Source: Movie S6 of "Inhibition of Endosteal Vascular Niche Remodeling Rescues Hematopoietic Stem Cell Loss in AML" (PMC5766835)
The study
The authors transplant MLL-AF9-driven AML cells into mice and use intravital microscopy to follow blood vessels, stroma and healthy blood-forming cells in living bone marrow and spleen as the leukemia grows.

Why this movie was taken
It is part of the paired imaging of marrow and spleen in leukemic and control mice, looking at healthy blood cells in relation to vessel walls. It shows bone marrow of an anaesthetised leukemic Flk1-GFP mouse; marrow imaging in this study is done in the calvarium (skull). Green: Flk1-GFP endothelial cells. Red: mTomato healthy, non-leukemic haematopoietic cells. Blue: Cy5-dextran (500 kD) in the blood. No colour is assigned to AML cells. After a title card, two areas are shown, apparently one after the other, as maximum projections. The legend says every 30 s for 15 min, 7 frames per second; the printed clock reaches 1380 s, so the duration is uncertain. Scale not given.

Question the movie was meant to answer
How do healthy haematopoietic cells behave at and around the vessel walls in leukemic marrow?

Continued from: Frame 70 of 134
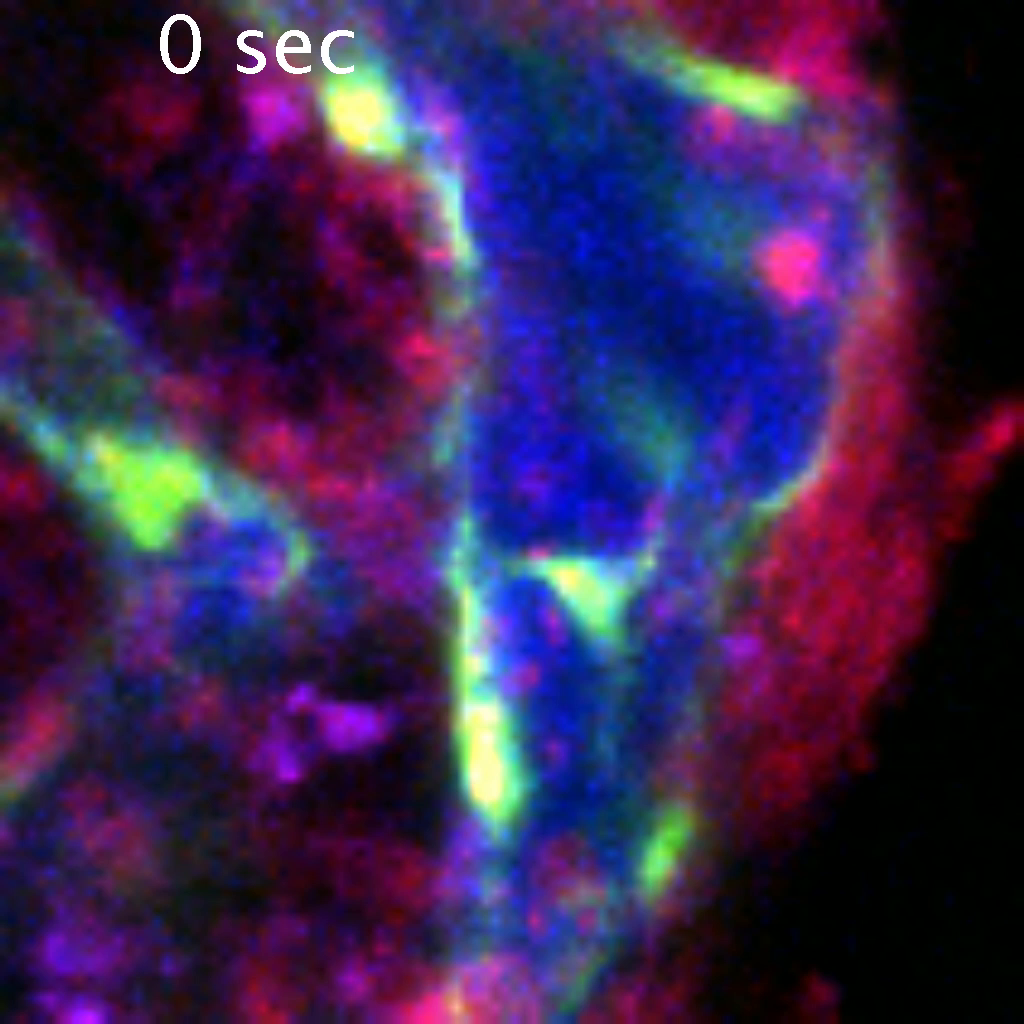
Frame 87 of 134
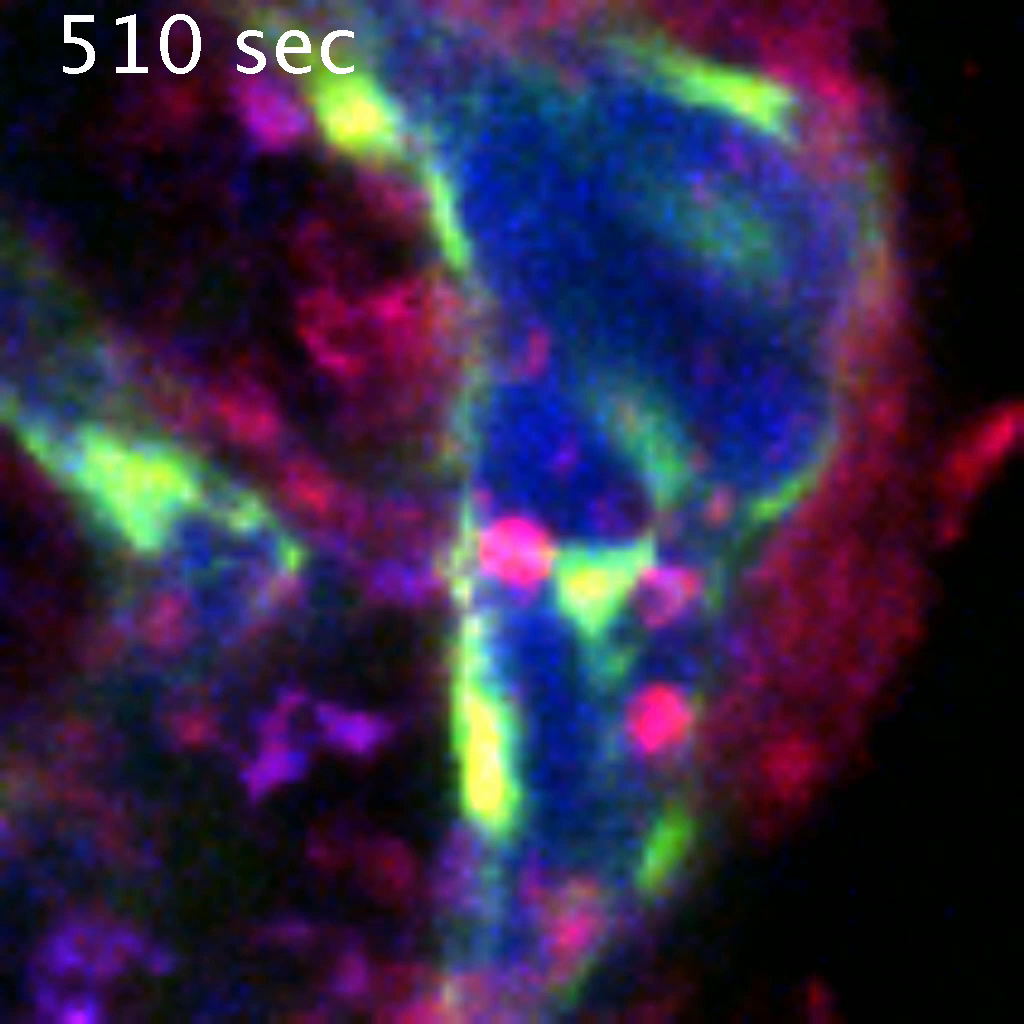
Healthy haematopoietic cells repeatedly pile up at the vessel's branch point, the step that must come before entry, but none has clearly crossed. They arrive in groups: several fill the mouth of the inner branch and sit around the Flk1-GFP wedge at 120 to 150 s, and a train of cells lies inside that branch at 390 s. Most do not stay. My candidate near the outer wall at 0 s is gone by 60 s, and a bright pair in the lumen at 330 s is gone by 360 s.

Two places beside the wedge hold cells longer. On its outer-branch side, cells come and go at 180 and 270 s, then a dimmer, ring-like cell occupies the same spot in every frame from about 390 to 510 s, which suggests firm adhesion, although overlap in depth is possible. In the gap between wedge and inner wall, a round cell is present from 450 to 510 s, through adhesion or simple trapping in a narrow opening.

The endothelium changes too. The GFP arm from wedge to inner wall is strong until about 120 s, then dims and thins after the first crowd of cells, as if the wedge is drawing it in or passing cells are stretching it.

A small mTomato spot outside the inner wall at 360 to 450 s is gone by 510 s; with no traceable passage, it is not evidence of extravasation.

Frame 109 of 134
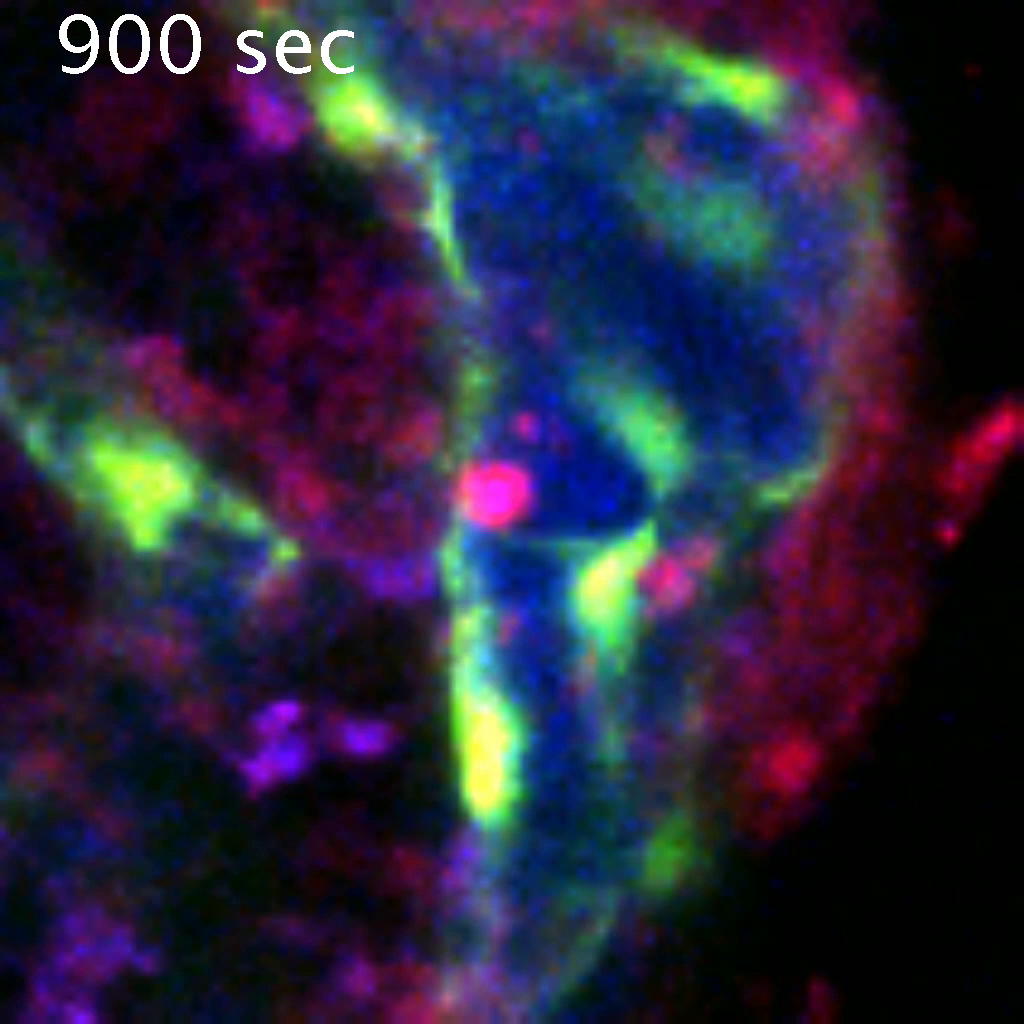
A healthy haematopoietic cell now appears to adhere to the inner sinusoid wall, the step expected before extravasation. At least one mTomato cell has occupied the mouth of the narrow branch in every frame since 450 s, with two from 720 s and three in a chain at 870 s, when the authors label the one against the wall "Adhesion". Occupants change places: at 840 s one cell is out in the lumen, one in the gap and one lower along the wall, so the labelled cell may have reached its position only within the last 30 s. By 900 s the other two have left, probably down the branch, while the labelled cell stays and its edge overlaps the Flk1-GFP line.

Its retention after the opening cleared favours adhesion over simple trapping, probably through integrins, although this comparison spans only 30 s. The cell remains round, with about 95% of its mTomato signal still on the luminal side, so crossing has not been shown.

The wedge's arm across the opening, broad at the start, has lost about two-thirds of its GFP signal while the nearby wall has not dimmed, and the wedge has become narrower. A thin strand is left. This is endothelial reshaping rather than bleaching, and crowding cells may have stretched the arm; the remaining strand may still slow cells here. The dimmer cell on the wedge's outer side stays in place.

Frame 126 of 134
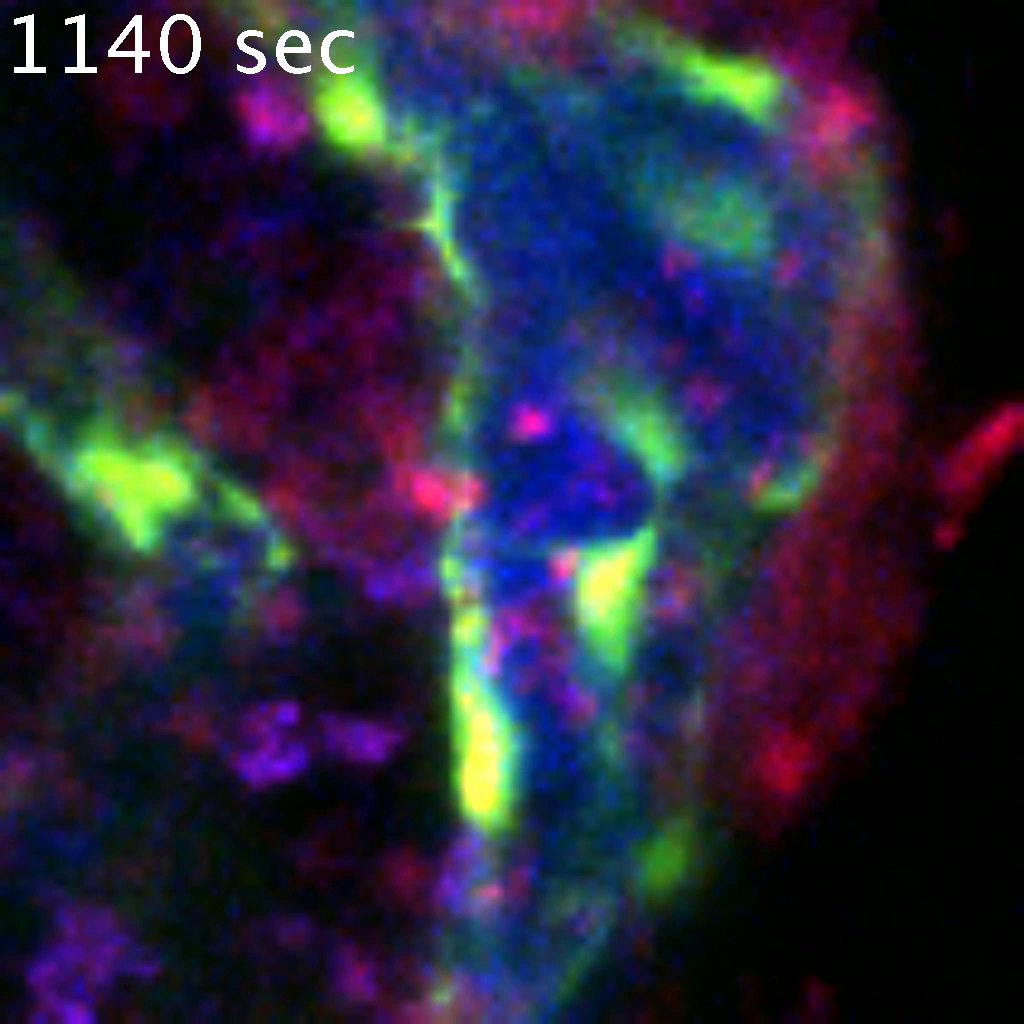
The adherent healthy cell is now extravasating, the movie's first direct evidence of entry into marrow. About 5% of its mTomato signal lies outside the Flk1-GFP wall at 900 s, roughly 30% at 960 s and half at 990 s, when it is a dumbbell with a waist at the endothelial line. The outside share then reaches about 65% at 1110 s and 70% at 1140 s, with a small part still in the wall. This reciprocal shift fits one cell pulling itself through a narrow pore better than two overlapping cells.

Passage is slow: at 1140 s the cell has been in the wall for about 180 s, whereas the earlier exit took 30 to 60 s. For comparison, lymphocytes crossing lymph-node venules in living mice take 4 to 7 min (PMC6581778), so this pace is not unusual. Squeezing the nucleus through, probably by actomyosin contraction, may be the slow part, but two events cannot establish a directional difference.

No dextran plume spreads outside, so the endothelium probably seals tightly around the cell. The dimmer cell beyond the wedge had kept its place for about 12 min, to 1110 s, without visibly crossing, then fades where it sits. It may have detached or shifted out of the imaged depth. Long retention alone, then, need not lead to entry, whereas the labelled cell began crossing within about 90 s.

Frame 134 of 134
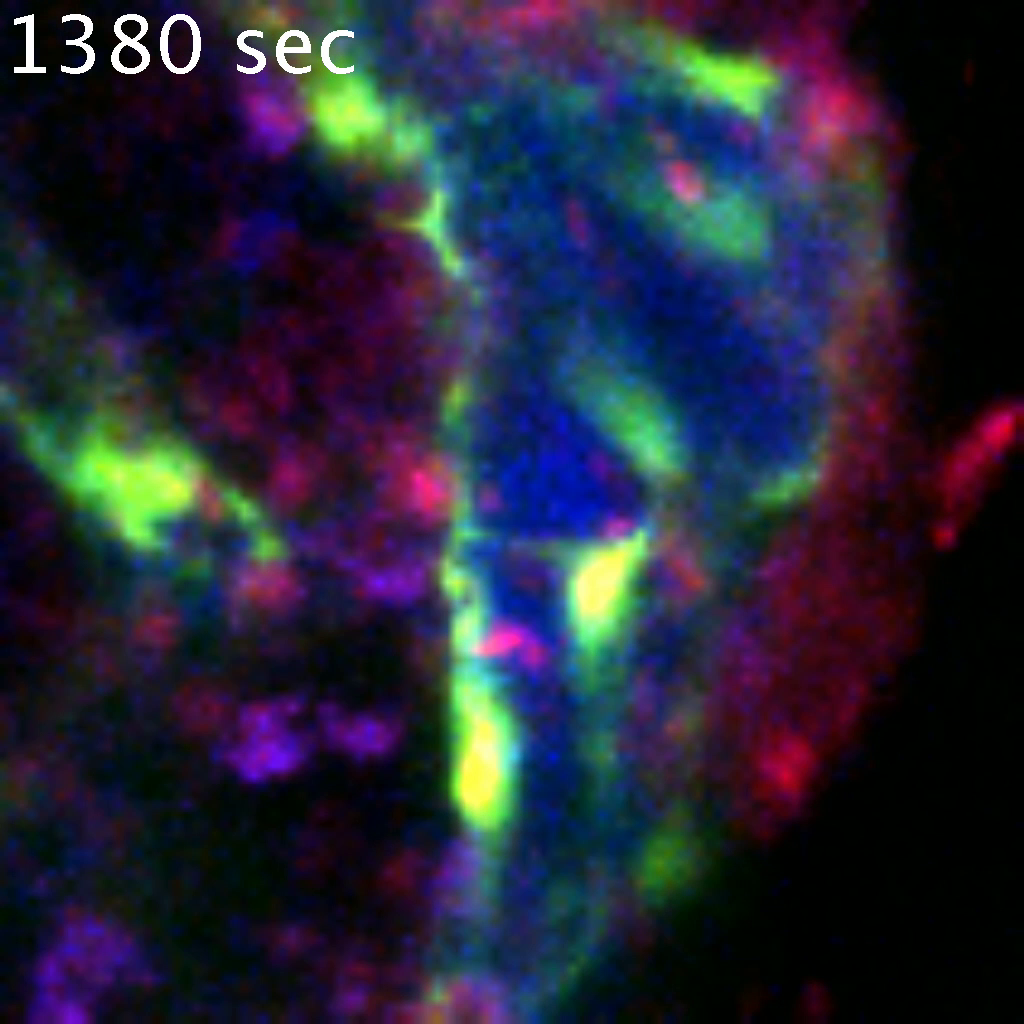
The healthy haematopoietic cell completes its extravasation and stays as a perivascular cell, the traceable outcome I said would be needed to support entry. The last mTomato in the wall at 1140 s has been drawn out by 1170 s, leaving a compact cell on the marrow side. Crossing therefore took about 210 s from the first clear bulge outside the wall at 960 s, and 5 min from labelled adhesion.

The cell then remains beside its exit site until 1380 s without clear sideways movement. Its signal falls by about a third while the surrounding mTomato marrow hardly dims, so it may be moving out of the imaged depth rather than simply resting. Local CXCL12 or matrix adhesion might hold it there, though crowding or a pause could too. Flk1-GFP at the crossing point, weak while the cell was in the wall, rises well above that level by 1260 s and no dextran plume appears, so the barrier probably resealed.

Other healthy cells are still only briefly held: a bright cell near the opening is seen only at 1320 s, and a curved cell touching the inner wall of the narrow branch only at 1380 s. The thin GFP strand persists across the opening, supporting an endothelial process.

Thus leukemic marrow permits two-way crossing, but these examples cannot show net loss or an AML effect.

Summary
Marrow sinusoids separate blood from tissue with one thin Flk1-GFP endothelial layer. In this leukemic marrow, healthy mTomato cells or cell parts crossed it in both directions. In the first area, an mTomato streak reached the thin wall beside a thick GFP patch at 120 s, a body sat in the wall at 150 s, lay in the dextran-filled lumen at 180 and 210 s, and was almost gone by 240 s, probably carried off by flow. A cell in the same recess at 480-600 s was luminal throughout and is not a clear second exit.

In the second area, cells arrived in groups and piled up at the mouth of a narrow branch, which held at least one cell in every frame from 450 s. One, labelled "Adhesion" at 870 s, remained when its neighbours left by 900 s. About 30% of it was outside the wall at 960 s, half at 990 s and 70% at 1140 s, and it had cleared the wall by 1170 s. It apparently stayed beside the vessel until 1380 s, dimming. Another cell kept its place beside the endothelial wedge for about 12 min without visibly crossing. Squeezing was probably driven by actomyosin and adhesion by integrins, neither imaged here. At both sites the wall's GFP was weak during passage and recovered afterwards, without a dextran plume.

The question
The movie answers partly. Healthy cells in leukemic marrow pass through the lumen, pause at the wall, adhere, and cross both ways. Extravasation is the stronger case: one cell can be followed from adhesion through a dumbbell to a perivascular position (frames 109, 126 and 134). Intravasation rests on fewer time points and a small body that disappears (before frame 38); frame 55 adds no firm second case. Projected depth leaves some doubt about cell positions. The lack of a 500 kD plume argues only against gross leakage; in human AML xenografts, marrow vessels leaked 65-85 kDa dextran (PMC5598545). These selected examples cannot give crossing rates, net loss, cell type or an effect of AML, which would need counts over many vessels and the control mice.

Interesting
1. The endothelial wedge changes shape. Its arm across the branch opening is broad at 0-120 s, loses about two-thirds of its GFP signal by 900 s while the nearby wall does not dim, and persists as a thin strand. Crowding cells may stretch it, or the endothelial cell may retract by itself. I am confident of the thinning, unsure of the cause and of whether the strand catches cells. High-resolution 3D imaging with flow tracking, in leukemic and control mice, could test this.

2. The exit took 30-60 s, while the entering cell took about 210 s. The exiting body was only about 0.6 times as wide as round luminal cells, even when free of the wall, so it may be a small leukocyte or a megakaryocyte fragment; in other work megakaryocytes push large protrusions into sinusoids (PMC6211653). With one event each, confidence is low. Faster imaging with nuclear and lineage labels, over many crossings, would test it.

3. Some branched or clustered marrow cells carry dextran-channel signal, already present at 0 s in both areas. In the first area the dextran-channel signal over marrow cells falls by nearly half, faster than their mTomato, while the lumen stays much brighter. This suggests a bleaching signal that plasma does not replenish, which argues against fast leakage. Perivascular macrophages may have taken up dextran earlier, but autofluorescence is possible, so confidence is low. Imaging before and after dextran injection, with a macrophage reporter and single-colour controls, would distinguish these.

